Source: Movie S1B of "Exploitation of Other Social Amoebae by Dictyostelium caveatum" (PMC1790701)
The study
The authors mix amoebae of D. caveatum with amoebae of other social amoeba species, mainly Dictyostelium discoideum, and use live-cell microscopy to follow how individual cells of the two species interact. They also follow what happens to mixed populations during development.

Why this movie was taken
It repeats an experiment in which D. caveatum carried a red dye (Cell Tracker Red), this time with unlabelled D. caveatum. D. discoideum amoebae express GFP. The cells are in a glass-bottom Petri dish, probably in HL5 medium as in the first experiment. The left panel appears to be phase contrast, showing all cells; the right panel appears to be GFP fluorescence in grey, of the same field, showing D. discoideum. Vertical lines in the right panel look like an imaging artefact. Images were taken through a 40x objective every 5 to 10 s. A clock is printed top left, apparently hours:minutes:seconds; total duration is not stated. No scale bar. A title overlies the opening image.

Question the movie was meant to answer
What do unlabelled D. caveatum and GFP-expressing D. discoideum cells do when they meet, how quickly, what becomes of each cell and its GFP signal, and does the red dye affect this behaviour?

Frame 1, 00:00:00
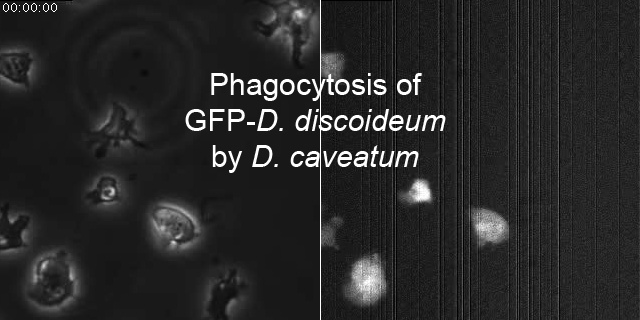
Two social amoebae share this dish: *D. discoideum*, whose cytoplasm is filled with GFP, and *D. caveatum*, which carries no label and is identified by being visible in phase contrast but dark in fluorescence. Both crawl by actin-driven protrusion, and in other work both feed on bacteria by phagocytosis, spreading an actin-rich cup around a particle and sealing it into a vacuole that acidifies and digests it. *D. caveatum* is known to eat other amoebae too, a harder task because the prey is nearly its own size and can move. GFP serves as a tracer here: prey cytoplasm taken into a predator should appear inside a cell that was dark before, then fade if acid and proteases destroy it.

For now the populations look mostly separate. Three ragged cells with dark, branching projections lack detectable GFP and are probably *D. caveatum*. Four rounder or broader cells fluoresce clearly, including a small, bright one just below a presumed predator, with no clear contact between them. A spiky cell at the left edge glows only faintly; it may be a weakly expressing *D. discoideum* or a *D. caveatum* that has already fed. The title announces phagocytosis, but no engulfment is evident yet.

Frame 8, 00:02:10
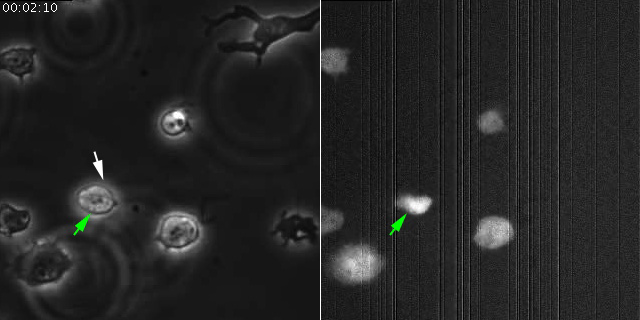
*D. caveatum* has captured and apparently engulfed the small, bright *D. discoideum* cell, within about 80 seconds of the first visible contact. The predator, now confirmed by the authors' label, had reached its prey by 00:00:52 with a narrow extension. It then shifted its body onto the prey, and by 00:01:44 the two formed one compact body with a knob of GFP-bearing prey still sticking out. That knob is now almost gone, and a single rounded outline surrounds both cells.

The GFP remains bright and confined to the lower part of this body, leaving the predator's own cytoplasm dark. This argues against cell fusion, which would let GFP spread, and shows that the prey has not yet been digested or leaked substantially. Probably an actin-driven phagocytic cup advanced along the prey while the predator drew in its branches, although sealing of the vacuole cannot be resolved. Neighbouring cells remain uneaten, including a rounded, weakly GFP-positive newcomer that is probably *D. discoideum* settling onto the glass.

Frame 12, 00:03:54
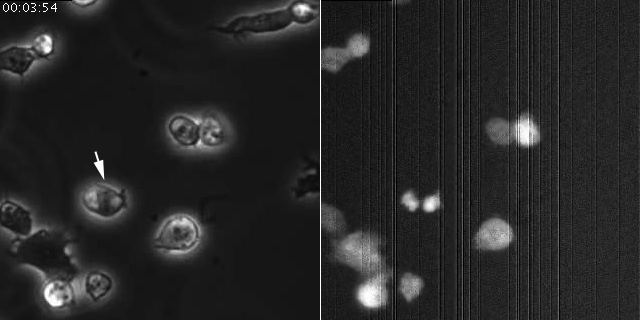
Inside the *D. caveatum* predator, the captured prey has separated into two GFP-bearing masses, so the meal is apparently being broken up soon after engulfment. The GFP had a narrow waist by 00:02:36 and formed two distinct spots by 00:03:02; these then stayed apart at opposite ends of the predator, the left one now looking notched. In phase contrast, paler regions at the two ends flank a darker middle, consistent with predator cytoplasm between two prey-containing compartments.

Probably the predator's actomyosin cortex or vacuole membrane squeezed and pinched the prey, although a thin bridge below detection could still join the pieces. Smaller pieces would expose more surface to digestive enzymes. Both remain bright and the gap dark, so there is no sign yet of GFP destruction or of leakage into predator cytoplasm. A small spur stands at the predator's right end, beside the right-hand mass. A tip of GFP reached its base at 00:03:28, so prey material may be pushing the surface outward there; a new predator front is the other possibility.

Several more GFP-positive cells have settled, some beside other *D. discoideum*, without visible engulfment.

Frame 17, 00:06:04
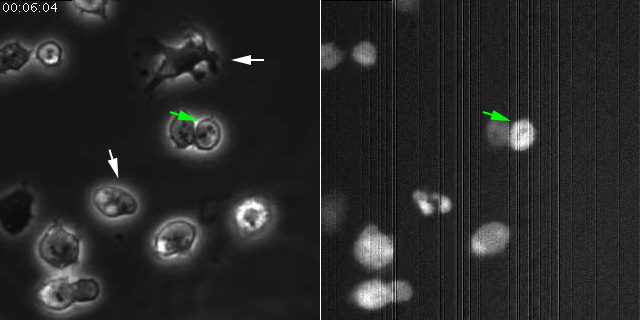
The fed *D. caveatum* is still breaking up its meal, while a second *D. caveatum* has come close to another potential victim. Inside the first, the right-hand GFP mass stretched sideways from 00:04:46 and by 00:05:38 had given rise to a third lobe, which now lies against the left mass. This looks like repeated squeezing and pinching, though thin bridges may remain. The pieces are still bright and the predator cytoplasm mostly dark, so there is no sign of GFP destruction. The spur at the predator's right end again held GFP at 00:04:20 and was gone by 00:04:46, so it probably contained prey material rather than a new predator front.

The second predator is the ragged, GFP-negative cell that the authors labelled *D. caveatum* at the top edge of the opening scene. It stretched out as it crawled in from that edge, then shortened and spread into many dark projections just above a pair of *D. discoideum*. The authors mark the brighter one as prey, but no clear contact is visible, so whether the predator sensed it is unknown. A round GFP-negative cell, possibly *D. caveatum*, has also settled.

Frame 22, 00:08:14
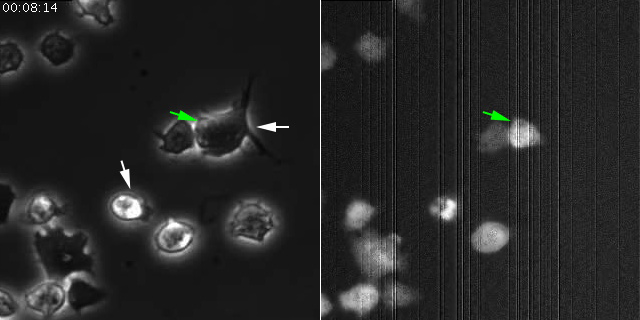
The second *D. caveatum* has turned from searching to attack. At 00:06:30 it spread arms in several directions. One reached down beside the bright *D. discoideum*, and the body then funnelled into that arm, giving probable contact by 00:06:56 and clear contact by 00:07:22. By 00:08:14 predator and prey form one broad body, with two thin predator projections still outside, perhaps anchoring it to the glass. The prey's GFP is intact but drawn to a point on the predator's side, suggesting that the prey is being pulled in as the predator spreads over it. Complete engulfment is not evident, and the dimmer neighbour remains outside.

In the first predator, the GFP pieces have moved back together into a tight, bright cluster. Fragmentation may therefore be incomplete, or separate vacuoles may simply have regrouped; digestion of GFP is still not apparent.

The lower-left *D. discoideum* looks dimmer because it has flattened, spreading its GFP through a thinner layer.

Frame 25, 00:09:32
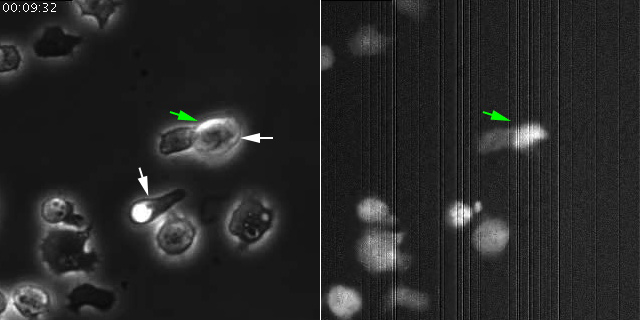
The first *D. caveatum* is regaining polarity while still carrying its meal. By 00:08:40 it had pushed a dark front out of its rounded body, and this front has since lengthened toward the upper right, leaving most of the GFP-bearing prey in a bulging rear. A small GFP fragment had budded from that mass by 00:09:06 and now lies apart from it near the base of the front. This again favours fragmentation, though a faint bridge remains possible. The rest of the front is GFP-dark, so prey cytoplasm is still contained and not obviously digested.

The second *D. caveatum* drew in one long projection by 00:08:40 and the other by 00:09:06, and now forms a smooth oval with the prey. A pale margin beyond the GFP, along the right and lower sides, is probably predator wrapped around it. Engulfment looks nearly complete, but cup closure is unresolved. The prey's GFP remains bright and has narrowed, suggesting compression. The dim neighbour still touches the pair, uneaten.

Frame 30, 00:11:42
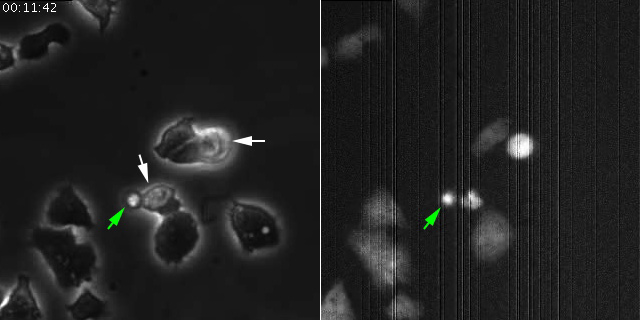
The first *D. caveatum* now appears to be pushing part of its meal outward. It drew in its front by 00:10:24, while GFP spread toward the former front end, reversing the earlier rear-loaded arrangement. At the opposite end, a small round knob stood out by 00:11:16, and now forms a bright GFP bead joined to the cell by a narrow neck. This could be prey being expelled or a vacuole pinched into a predator bulge; the membranes are unresolved. The dark gap between bead and remaining GFP supports fragmentation, with both pieces still fluorescent.

In the second *D. caveatum*, the prey rounded into a compact, bright GFP sphere, consistent with completed engulfment about four minutes after contact. By 00:11:16 the predator was extending a GFP-dark process alongside the dim neighbour, and this has since broadened. It may be resuming migration or probing a second victim, but the neighbour's GFP remains separate. Uneaten *D. discoideum* near the first predator are flattening, which explains their dimming.

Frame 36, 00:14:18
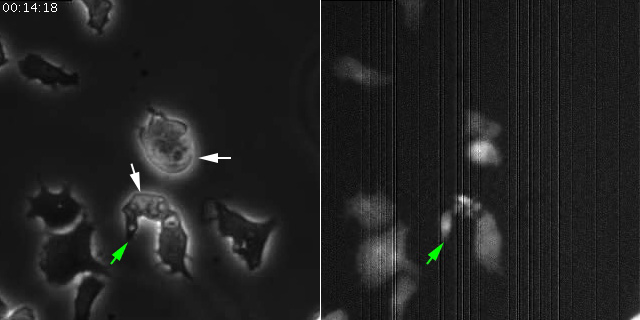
Part of the first meal now behaves like a living *D. discoideum* fragment escaping from *D. caveatum*. The green-arrowed bead put out a small foot by 00:12:34, then lost its round shape and lengthened away from the predator. GFP stretched into the extension, which favours prey cytoplasm with working actin over a vacuole merely bulging the predator, though the membranes are unresolved. The fragment still adjoins the predator, so escape is incomplete, and whether it holds a nucleus is unknown. The GFP left in the predator is now in small spots, suggesting further breakup; the neighbour below still touches it, uneaten.

The second *D. caveatum* drew in its dark process and rounded up beneath the dim neighbour, which it now partly surrounds, probably a second capture in progress. From about 00:13:26 its first prey's GFP dimmed and lost its spherical outline. Spreading of the prey could explain this, as could early leakage or GFP loss; the frames cannot separate them.

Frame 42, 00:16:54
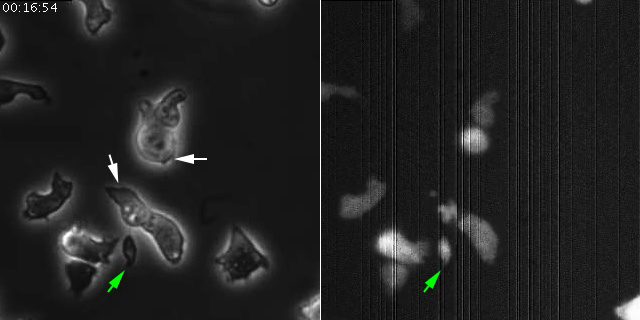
The escaping piece of *D. discoideum* has broken free of the first *D. caveatum*. It drew away on a tether that thinned by 00:16:02 and had parted by 00:16:28, leaving a spindle-shaped fragment with nearly half of the meal's remaining GFP. Its retained GFP suggests a resealed membrane; traction by the fragment and pulling by the predator could both have snapped the tether. Long-term survival would probably require a nucleus, which is not visible here. Fragment and meal together have dimmed no more than an uneaten neighbour, so digestion need not be invoked. The predator then pushed a dark front away from the fragment, still carrying GFP pieces, while its other end presses against that neighbour.

The second *D. caveatum* nearly, perhaps fully, enclosed the dim neighbour as well: at 00:15:10 one smooth outline surrounded both *D. discoideum*. From 00:15:36 the neighbour pushed a GFP-bearing projection out and has since partly emerged, so a living cell can still back out of the cup at this stage. The first prey is round again but no brighter; its gradual dimming is close to that of uneaten cells, which points to bleaching.

A *D. discoideum* at lower left brightened as it rounded up.

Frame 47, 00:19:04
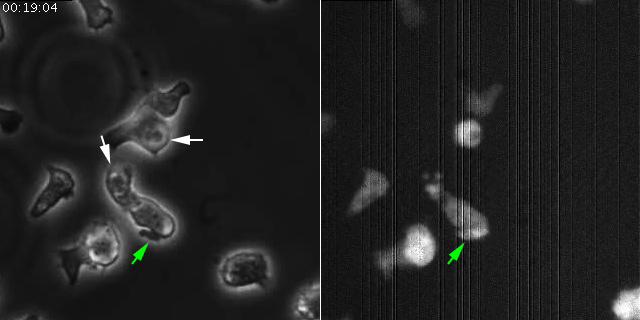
The piece of *D. discoideum* that broke out of the first *D. caveatum* behaves as a motile fragment. It rounded up by 00:17:20, put out small projections by 00:17:46, reached the uneaten *D. discoideum* by 00:18:12, and then slid along that cell's flank to lie beneath its far end. The host cell drew back a shorter way in the opposite direction over the same period, so the fragment was crawling across the dish rather than being carried. That implies working actin and adhesion, and its retained GFP supports an intact membrane. Its outline stays distinct, with no sign of fusion. Whether it has a nucleus remains unknown.

The first predator's remaining GFP now sits in a few small spots as it bends away. Its junction with the neighbour has narrowed, so this contact has not become a capture.

The second *D. caveatum* drew in a brief dark protrusion, then from 00:18:38 spread a broad GFP-dark front, carrying its prey as a bright sphere. The dim neighbour has pulled most of its body out of the predator's embrace and stretched outward, so the second engulfment is failing.

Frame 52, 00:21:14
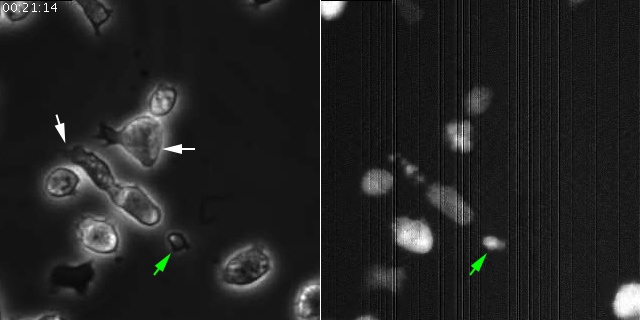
The second *D. caveatum* now appears to be breaking up its meal, about 14 minutes after contact, far later than the first predator did. Its prey kept a spherical GFP outline until 00:20:22, became irregular by 00:20:48 and is now lobed, though not clearly separated into pieces. Meanwhile the predator sent a long GFP-dark process downward, bent it and withdrew it by 00:21:14, as another dark process re-extended on its left. Cortical contraction during these reversals may be deforming the prey. The dim neighbour has rounded up and barely touches it; it has come out of its near-engulfment whole and with its GFP, so the second capture has failed.

The first *D. caveatum* stretches away from its other neighbour, still joined by a narrow neck, and its remaining GFP is strung out as several small spots, supporting further fragmentation.

The escaped *D. discoideum* fragment parted from its host's tip by 00:20:48, mostly because the host drew back along with the stretching predator, then crept a little farther off. It keeps changing shape with its GFP retained, which fits an intact membrane and working actin but does not show lasting viability.

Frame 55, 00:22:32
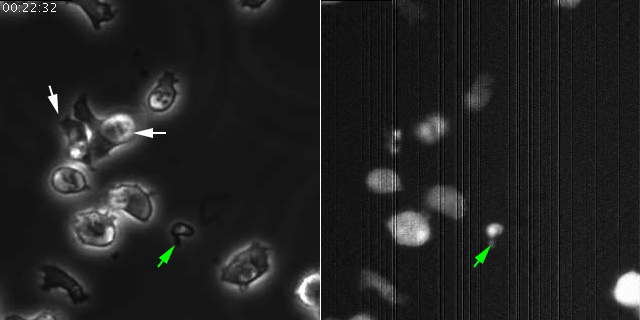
The first *D. caveatum* has finally let go of its lower neighbour. The narrow neck between them had parted by 00:22:06, leaving that *D. discoideum* whole and still fluorescent, so prolonged contact need not end in capture. The freed predator spread a thin GFP-dark front toward the second predator, and its meal has gathered into a short row of small GFP spots, probably residues in separate vacuoles. Less GFP is visible than after engulfment, but much left with the escaping piece, so digestion is not proven.

The second *D. caveatum* has regained strong polarity. Its dark process broadened into a front by 00:22:06, then split into two arms beside the first predator, with the prey carried in a rounded rear. The prey's GFP is unevenly two-lobed but still joined, so breakup remains incomplete. The predators now abut without visible attack or GFP transfer. The dim neighbour has separated, protruding away.

The escaped fragment keeps its GFP while lengthening, constricting and rounding again, so its cortex is still active, though it travels little.

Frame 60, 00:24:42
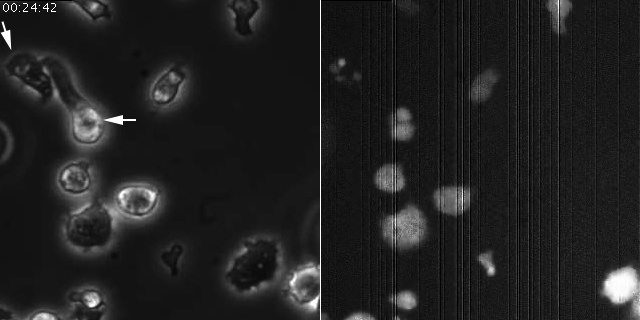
The second *D. caveatum* has probably split its prey, about 17 minutes after contact. The prey's GFP was knobbly, with several lobes, until 00:23:50, then resolved by 00:24:16 into two masses with a dark cleft that persists, although a thin bridge may remain. Over the same period the predator withdrew its lower arm by 00:23:24 and lengthened the other into a single GFP-dark front, leaving the prey in a rounded rear. Rear cortical contraction, squeezing the prey's vacuole, could link these changes, but this is a guess.

The first predator crawled away from the *D. discoideum* cells with the other's front alongside. Its GFP is scattered among several small spots whose summed signal fell by about a third since 00:22:32, and the second prey's fell by about a seventh, while uneaten neighbours and the escaped fragment changed by a tenth or less. The loss is thus greatest in the most broken-up meal, which fits acid quenching or digestion beginning in small vacuoles; the spots are faint and focus may contribute, so this is a hint rather than proof.

The escaped *D. discoideum* fragment keeps its GFP, narrowing into a dumbbell by 00:24:16 and then forking as it inches away, still active more than eight minutes after breaking free.

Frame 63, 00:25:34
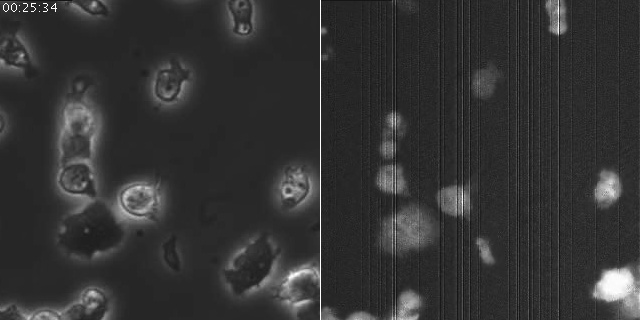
The second *D. caveatum* has abandoned its advance, and its broken meal is now strung out along a lengthening body. By 00:25:08 its GFP-dark front had shortened and curled, while an extension appeared at the opposite end. By 00:25:34 the old front was a small knob, and the extension reached the *D. discoideum* below. The prey's GFP now forms a short chain of lobes, which strengthens the case for fragmentation, though thin bridges remain possible.

One lobe followed the new extension from the start, unlike this predator's earlier GFP-dark fronts. The predator may have reversed polarity and carried a prey vacuole forward, or a living prey piece may be pushing outward, as in the first predator; the membranes are unresolved. The contacted neighbour keeps its separate GFP, so no second capture is evident.

The first predator is leaving the field with small GFP spots. A GFP-positive *D. discoideum* has settled at right, and the escaped fragment is still reshaping.

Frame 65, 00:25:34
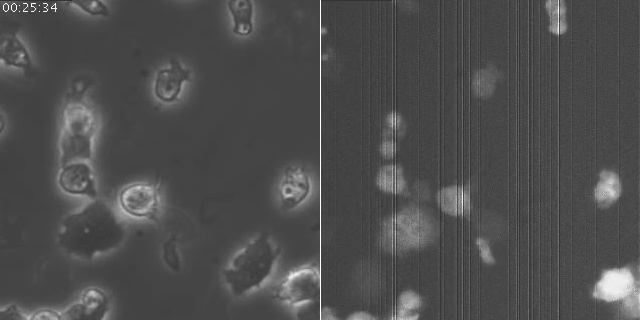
Neither predator nor prey has moved on: the clock still reads 00:25:34, and every cell keeps its outline and position. The overall paling and the faint new patches, near the *D. discoideum* below the second *D. caveatum* and beside the escaped fragment, look like another image being faded in, so they should not be read as GFP leaking from prey or as loss of GFP to digestion.

The biological state is therefore the one already described. About 18 minutes after contact, the second predator's prey is still fluorescent as a chain of lobes, and the escaped *D. discoideum* fragment still holds its GFP about nine minutes after breaking free. Up to this point the movie supports rapid capture followed by slow breakup of the prey, with escape possible for a piece of prey and for a nearly enclosed neighbour. GFP loss beyond the fading of uneaten cells appeared only in the last minutes and was modest, so digestion is at most beginning.

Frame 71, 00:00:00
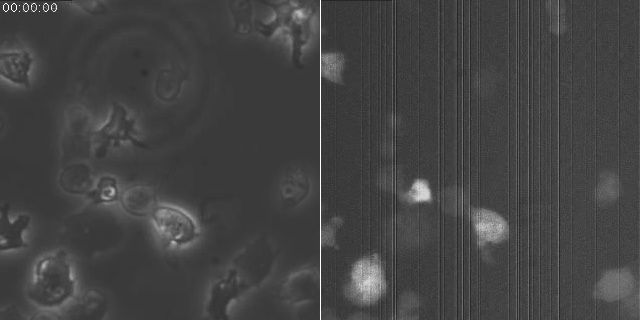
The amoebae have not reversed their behaviour: the sequence has dissolved back to its opening scene, with the clock reset to 00:00:00, confirming that the paling noted before was a fade. The dim chain of GFP lobes beside the branched *D. caveatum* is a ghost of the later scene, not prey inside this cell.

The first predator is again GFP-dark and branched, with a narrow gap between it and the intact *D. discoideum* it will capture. That prey looks smaller than its fluorescent neighbours, which may help explain why it was engulfed faster than the second victim, though it may simply be rounded up.

Seen against this start, the GFP later carried by both predators came from captured prey. Unlabelled *D. caveatum* hunted, engulfed and apparently fragmented prey, so red dye is not required for this behaviour; whether dye alters its speed cannot be judged here.

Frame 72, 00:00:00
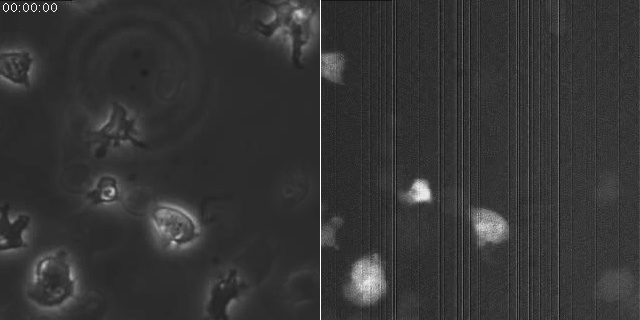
Neither species has done anything new: the clock still reads 00:00:00, and every amoeba of the opening scene keeps its shape and place while the last ghosts of the later scene fade. The vanishing patches, including the chain of lobes beside the branched *D. caveatum*, are therefore not GFP being lost or digested.

The signals that persist are real. The first prey keeps a thin, dimmer GFP-bearing foot on its left, so this *D. discoideum* was not simply rounded up before capture and was probably still able to protrude. The spiky cell at the left edge keeps a faint GFP signal that follows its outline and arms; this favours weak cytoplasmic GFP in a *D. discoideum* over prey held in a predator's vacuole.

Both predators can be compared with their unfed state here. The second is the ragged cell at the top edge, labelled *D. caveatum* by the authors, and like the first it shows no detectable GFP before it feeds.

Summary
*D. caveatum* preys on *D. discoideum* by gripping it and spreading over it, probably with an actin-driven phagocytic cup. Prey GFP then stays bounded inside a GFP-dark predator, which argues against cell fusion. The first predator touched a small *D. discoideum* by 00:00:52 and had apparently engulfed it by 00:02:10. Its prey formed two GFP masses by 00:03:02 and smaller pieces later. One piece bulged out by 00:11:16, extended a foot at 00:12:34, broke free by 00:16:28 with nearly half of the remaining GFP, then crawled and kept reshaping until the end (00:25:34). The second predator, present from the start, gripped its prey at about 00:07 and appeared to have engulfed it about four minutes later. It then nearly or fully enclosed a second *D. discoideum* (00:15:10), which pushed back out from 00:15:36 and left whole. The first-caught prey stayed roughly spherical until about 00:20:22, split into two masses by 00:24:16 and ended as a chain of lobes. Both predators extended and withdrew GFP-dark fronts while carrying prey. Predator actomyosin contraction probably helps break up the meal, but membranes and vacuole closure were not resolved. In other work *D. caveatum* is described as nibbling prey as well as swallowing it (PMC8616307); here prey were taken in nearly whole and broken up inside.

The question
The movie answers most of this. Unlabelled *D. caveatum* captures *D. discoideum* within minutes (00:00:52 to 00:02:10; 00:06:56 to about 00:11), remains motile and apparently fragments the prey (00:03:02, 00:24:42). GFP stays in discrete masses. For the first 16 minutes, eaten GFP faded little or no more than that of uneaten cells. Late on, signal in the first predator's small spots fell by about a third (00:22:32 to 00:24:42) and in the second meal by about a quarter (00:21:14 to 00:24:42), while uneaten neighbours and the escaped piece changed by about a tenth or less. That fits quenching or digestion beginning as prey are broken up, but is not proof. Red dye is not needed for capture or breakup. In the dyed experiment, one capture took about two minutes from contact to two GFP masses and another about seven minutes to engulf, so both sets show quick and slow cases; too few captures were followed to test a small effect of dye.

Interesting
1. The escaped prey piece crawled and kept its GFP for about nine minutes, suggesting a resealed membrane and working actin. I am confident of its motility, but not of its viability. A nuclear marker and a membrane marker in the prey, with longer tracking, would show whether it is a nucleated survivor or a short-lived cytoplast.

2. Prey seem to resist being killed. In *D. discoideum*, GFP in engulfed *Klebsiella* is quenched at a median of 3.5 minutes, when the bacteria die (PMC6382210), yet here whole prey stayed bright far longer. Prey may stay alive inside, or vacuoles this large may acidify slowly; a pH reporter beside GFP would separate these.

3. One neighbour escaped after near-enclosure, and another stayed in long contact without capture. Satiety, prey size, incomplete cup closure or active resistance could explain this. Scoring contacts for fed and starved predators, with prey unable to move, would help.

4. Breakup began about two minutes after contact in one predator but about 14 minutes in the other, where shape reversals preceded it. The timing difference is clear, the cause a guess. Imaging myosin II and vacuole membranes in the predator would test whether its cortex cuts the prey.

